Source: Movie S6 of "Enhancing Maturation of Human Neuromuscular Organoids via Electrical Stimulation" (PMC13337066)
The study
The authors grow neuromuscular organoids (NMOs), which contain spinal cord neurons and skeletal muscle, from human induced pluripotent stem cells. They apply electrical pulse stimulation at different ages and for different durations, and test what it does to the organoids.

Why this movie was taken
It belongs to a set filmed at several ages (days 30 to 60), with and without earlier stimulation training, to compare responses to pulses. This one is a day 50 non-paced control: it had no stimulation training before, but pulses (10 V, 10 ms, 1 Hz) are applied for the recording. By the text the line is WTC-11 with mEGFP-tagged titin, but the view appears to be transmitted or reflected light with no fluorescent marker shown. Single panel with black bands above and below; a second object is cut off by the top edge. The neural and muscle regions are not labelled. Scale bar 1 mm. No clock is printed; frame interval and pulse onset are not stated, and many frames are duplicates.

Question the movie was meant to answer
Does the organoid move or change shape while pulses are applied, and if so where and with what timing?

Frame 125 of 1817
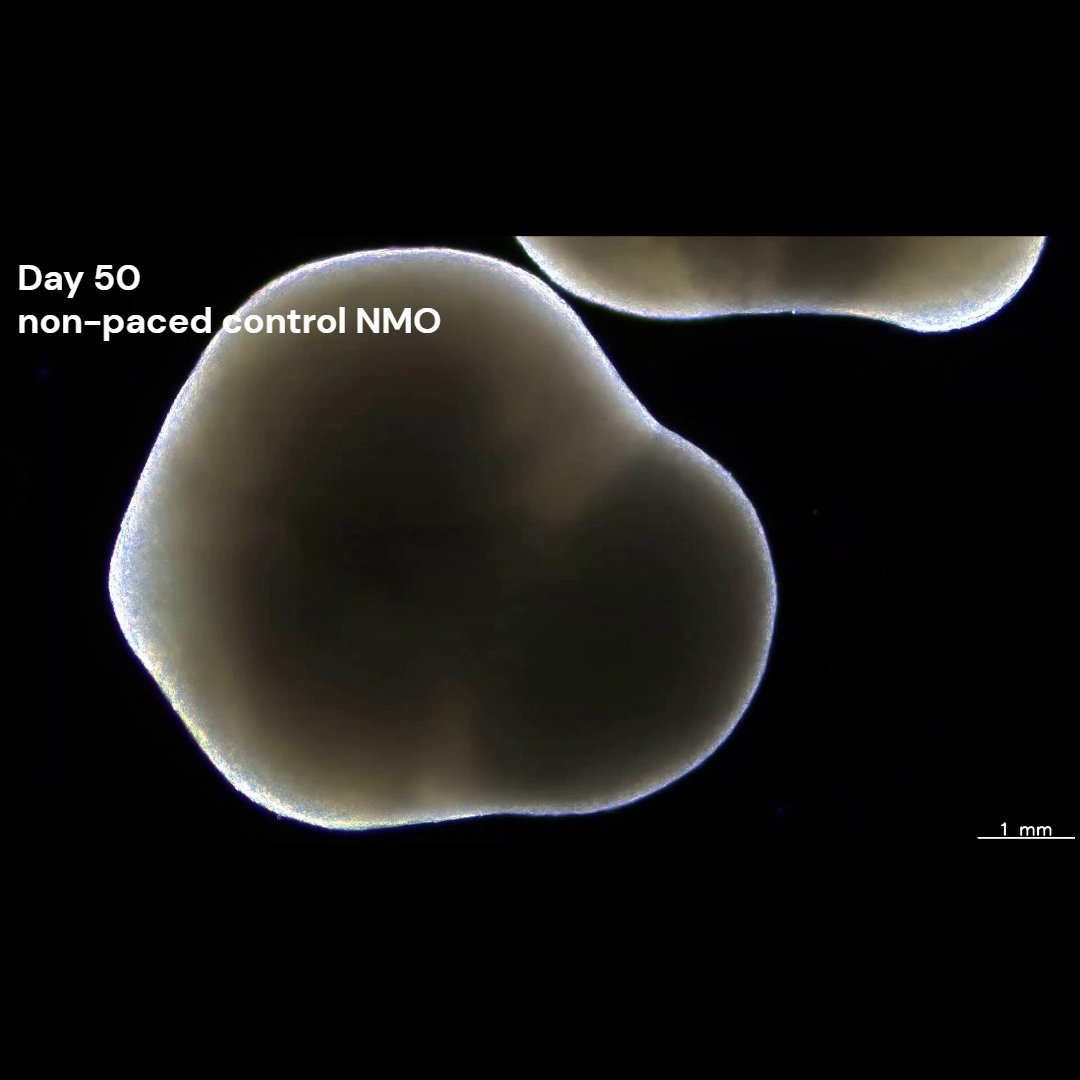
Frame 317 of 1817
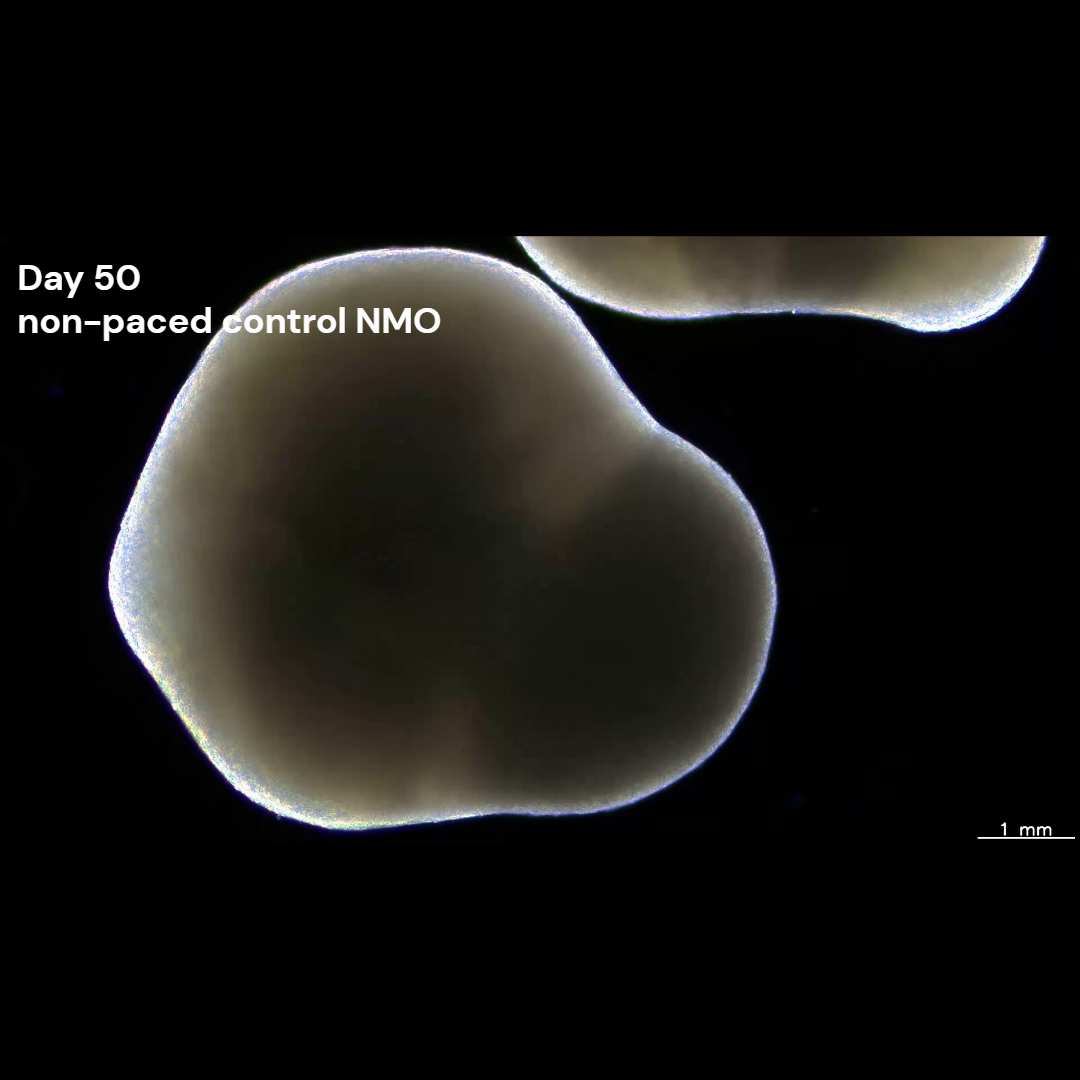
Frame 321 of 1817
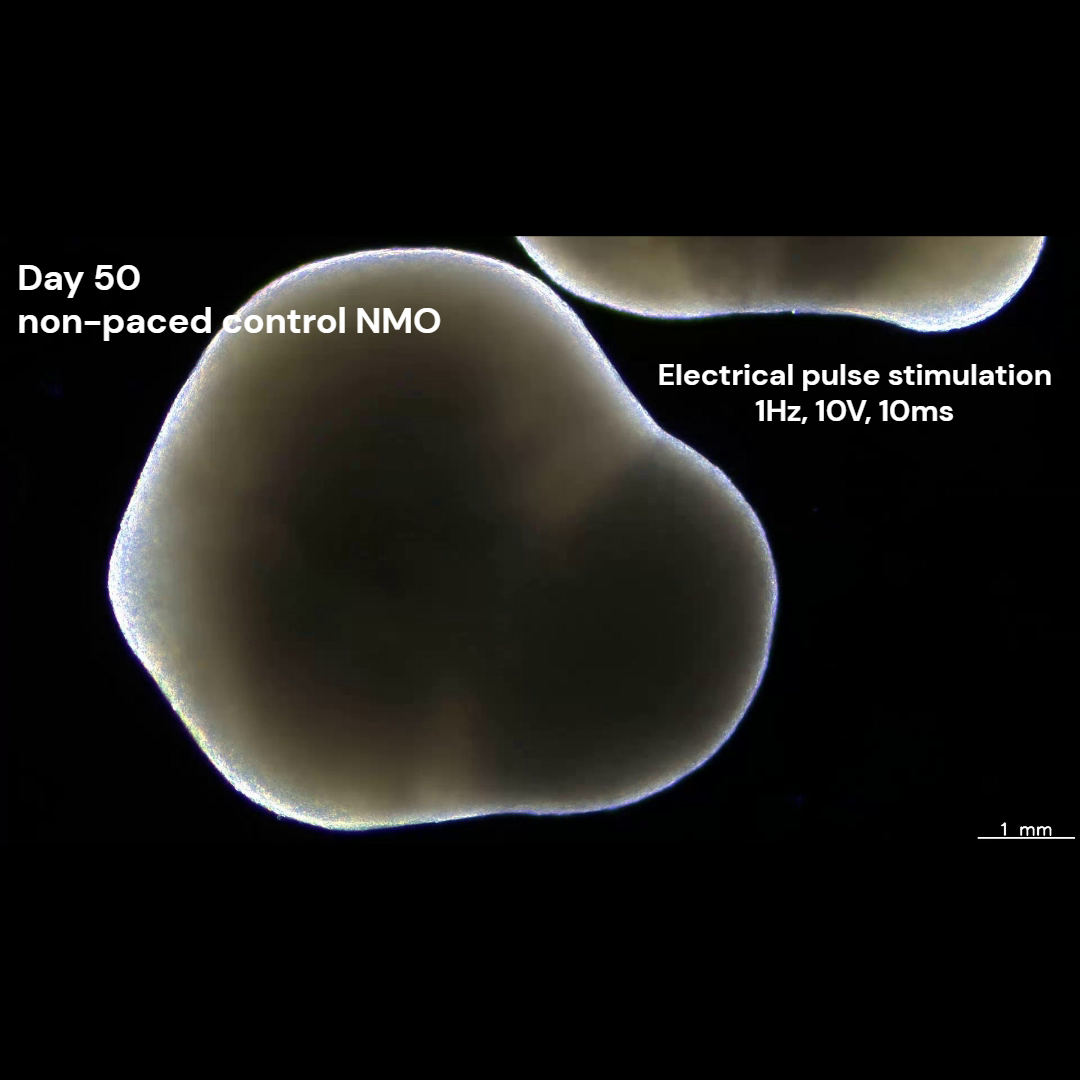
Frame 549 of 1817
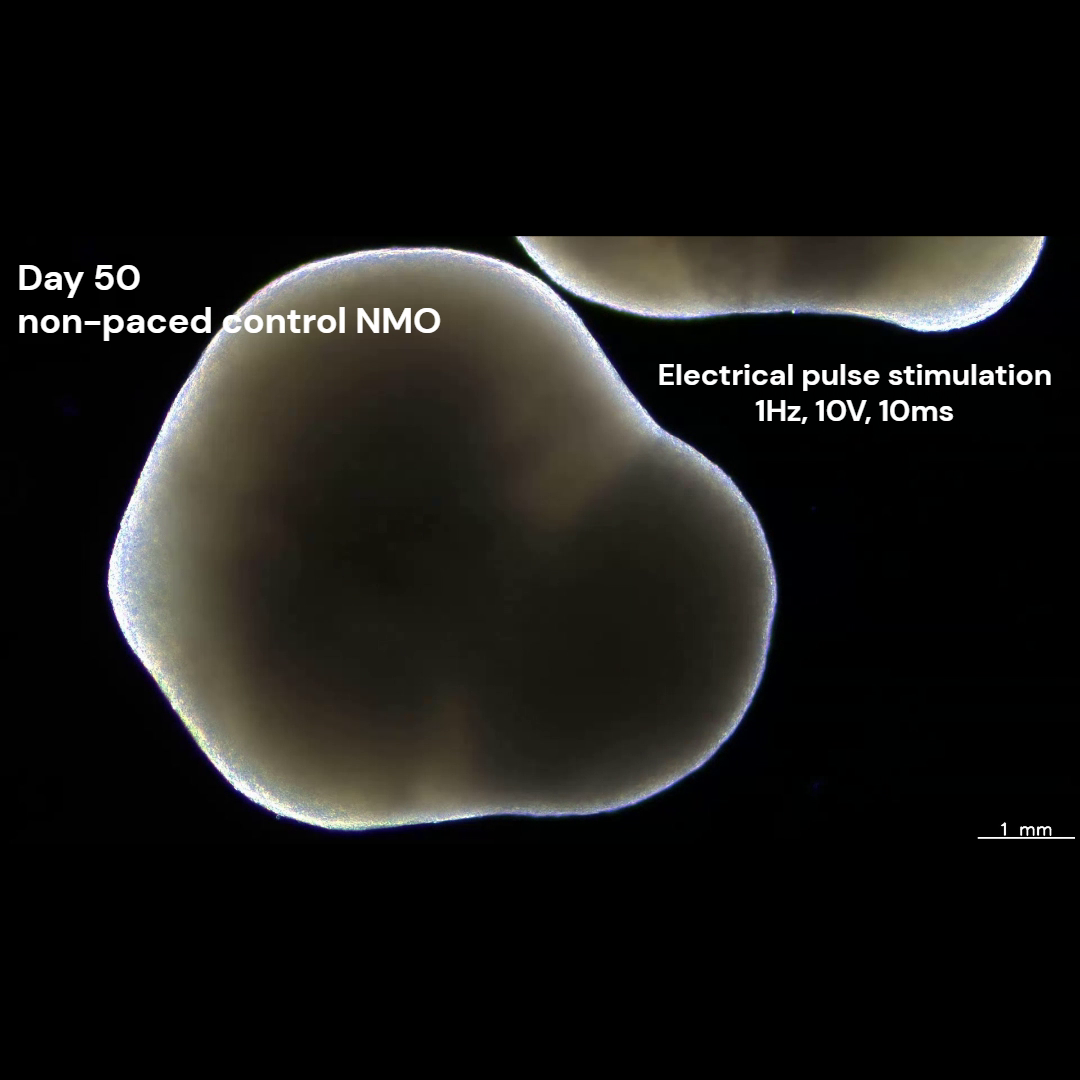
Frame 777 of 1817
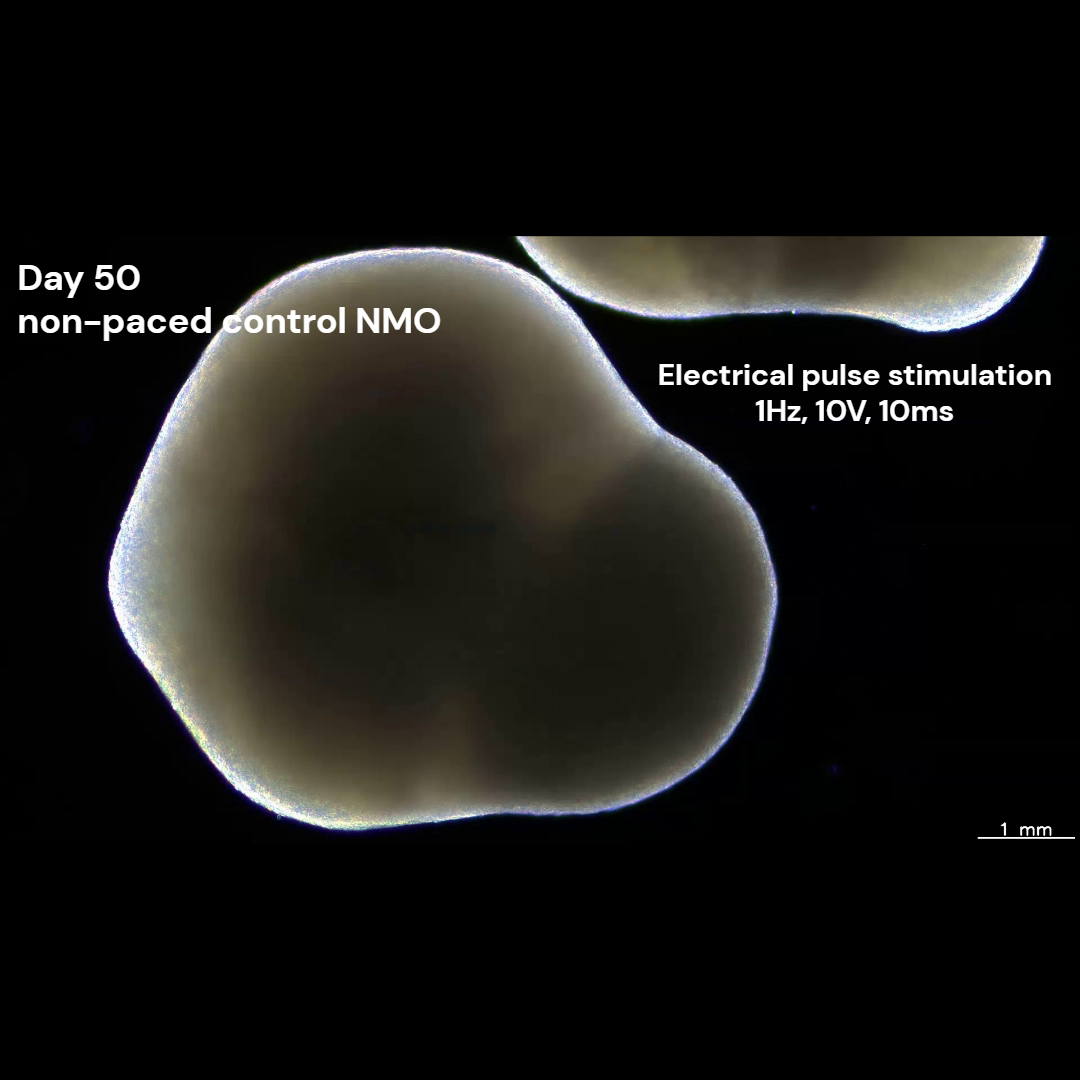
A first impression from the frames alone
The first pulses give a contraction several times larger than any later beat, which then decays without dropped beats. Seen and measured in my notes: the flank jumps to almost 40 µm inside rest at the label and about 55 µm after a second stroke. Later beats are about 14 µm, then 10, then 7 to 8 µm. The standing pull falls from about 30 µm to just over 20 µm by frame 777 and about 9 µm by frames 1213 to 1441. Every cycle still gets a stroke, so excitability is not simply lost. Inference: rested calcium stores or synapses may release more at first, the first pulses may trigger a neural burst that later adapts, or the soft tissue may slacken. A neural burst riding on direct muscle excitation would give both a large sustained opening and small faithful later beats.

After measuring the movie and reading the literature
First pulses squeeze mini-muscle hardest, then response settles
When 1-per-second electrical pulses start, the muscle lobe of this lab-grown nerve-muscle organoid is squeezed furthest within the first two beats, stays partly contracted, and settles over tens of seconds to small beats that still follow the pulses; 5 of 7 other stimulated movies measured show a similar opening and decay.

The cause is untested: no force, calcium, rested repeat, contraction-blocked control or onset under curare is on film. The movement itself is real.

I tracked the outline every 4 frames with about 0.4 µm noise on the flank. The small lobe is still until about frame 255. At the label (frame 321) the upper flank jumps to 38 µm inside rest within one sample, and a second stroke, before full relaxation, carries it to 61 µm at frame 361. The lobe then settles to 10-15 µm beats riding on a standing pull of 20-30 µm. By frames 1200-1370 beats are about 8 µm and the pull 5-7 µm. Peaks continue to the end at about 1 Hz (0.988 Hz at 30 fps).

Several measurements narrow the claim. Stroke for stroke, the first two are about 2 times the largest later beats and 4 times the last, not several times throughout. A slow 12 µm contraction begins 2 s before the first pulse response. The standing pull rises again after about frame 1400. The first stroke also has its own geometry, tip out 49 µm and lower underside in 28 µm, so pose change is mixed with contraction.

By whole-contour displacement, an opening maximum that decays to under half is seen in 5 of 7 other stimulated movies (S3, S4, S5, S7, S26). S27, a chronically trained organoid, jumps but grows until about frame 600 and barely decays; S11 declines modestly before its field is reframed. The opening exceeds later beats at least twofold in 6 of 7; in S7 beats hardly shrink. Trained organoids S5 and S7 decay like controls, so a training effect rests on S27 alone.

For mechanism, the day 30 organoids show the opening although NMJs are only starting to form. With the paper's conclusion that pulses excite muscle directly, this leans against a neural burst. I infer an onset transient of rested, slowly relaxing muscle plus settling of a soft lobe; stores, crossbridges and viscoelasticity cannot be separated, and a neural share is not excluded.

The paper measures strain from the first peak of a 60 s trace with pulses from 10 s and fits exponential relaxation, but the passages read do not compare first and later beats. I saw none of its figures; Fig. S21c could not be displayed and may show this. The nearest other paper opened treats force loss over minutes of repeated tetani. The result is mostly ordinary. Its use, from this sample, is a caution: first-peak strain may report the onset transient and not the steady beat.

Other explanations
1. Mechanical settling or repositioning of a free lobe as the main cause (about 20%, and a likely contributor). For: tip and underside reverse direction after the first stroke, the final pose differs from the start, and in S7 the offset decays with little loss of beat size. Against: the left side hardly moves, and in S6 the beats shrink as well as the offset. S3 may include movement of the whole small organoid.
2. Neural or NMJ burst triggered by the first pulses, later adapting (about 15%). For: a slow contraction 2 s before the train shows other drive in this organoid, and the paper notes spontaneous activity beside evoked beats. Against: opening and decay also in S3 at day 30. Not tested: S11 begins its curare section with stimulation already on.
3. Spontaneous contraction coinciding with onset (about 4%). For: the pre-pulse event. Against: the opening rises about 29 µm within one 4-frame sample, against 16-20 frames for the pre-pulse event, and similar onsets occur in other movies.
4. Different pulse settings at the start, or an exposure or editing artefact (about 1%). For: nothing found. Against: one stated setting, pulses after the first 10 s; label at frame 321, about 10.7 s at 30 fps; edge motion of opposite sign around the contour. The delivered voltage was not recorded.

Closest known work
Nearest, opened: PMC13337066 (source). Same organoids and pulses; quantifies first-peak strain and exponential relaxation at day 60. Left as new: the explicit comparison of opening with later beats, the standing offset, and its presence from day 30 to 60; Fig. S21c may already show part of this.
PMC11464147 (passages read): human engineered 3D muscle; fatigability as 50% force loss over 10 min of repeated submaximal tetani, improved by training. Same: response falls with repeated stimulation. Differs: no neurons, tetani, minutes.
Not opened, start of abstract only: PMC3534077 (C2C12 myotubes contracting at 1 Hz for at least 3 h); PMC5760720 (hPSC muscle bundles with positive force-frequency relation).
Twitch decline and incomplete relaxation under repeated stimulation are established muscle physiology. Five searches found no description of this onset in neuromuscular organoids.

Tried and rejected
A fixed-centre radial edge tracker failed beside the pulse label, where text was taken as tissue; replaced by contour normals limited to ±15 px. The first all-movie script returned nothing and was rerun in parts. The S11 step at about frame 940 was not read as a curare effect: the whole field, including neighbouring organoids, shifts. Absolute sizes were not compared between movies, because visible contour and pose differ. Decay constants were not fitted, because the standing pull rises again late. Viewing folders before opening them failed. A training effect on the decay was considered and marked down, because S5 and S7 also decay.

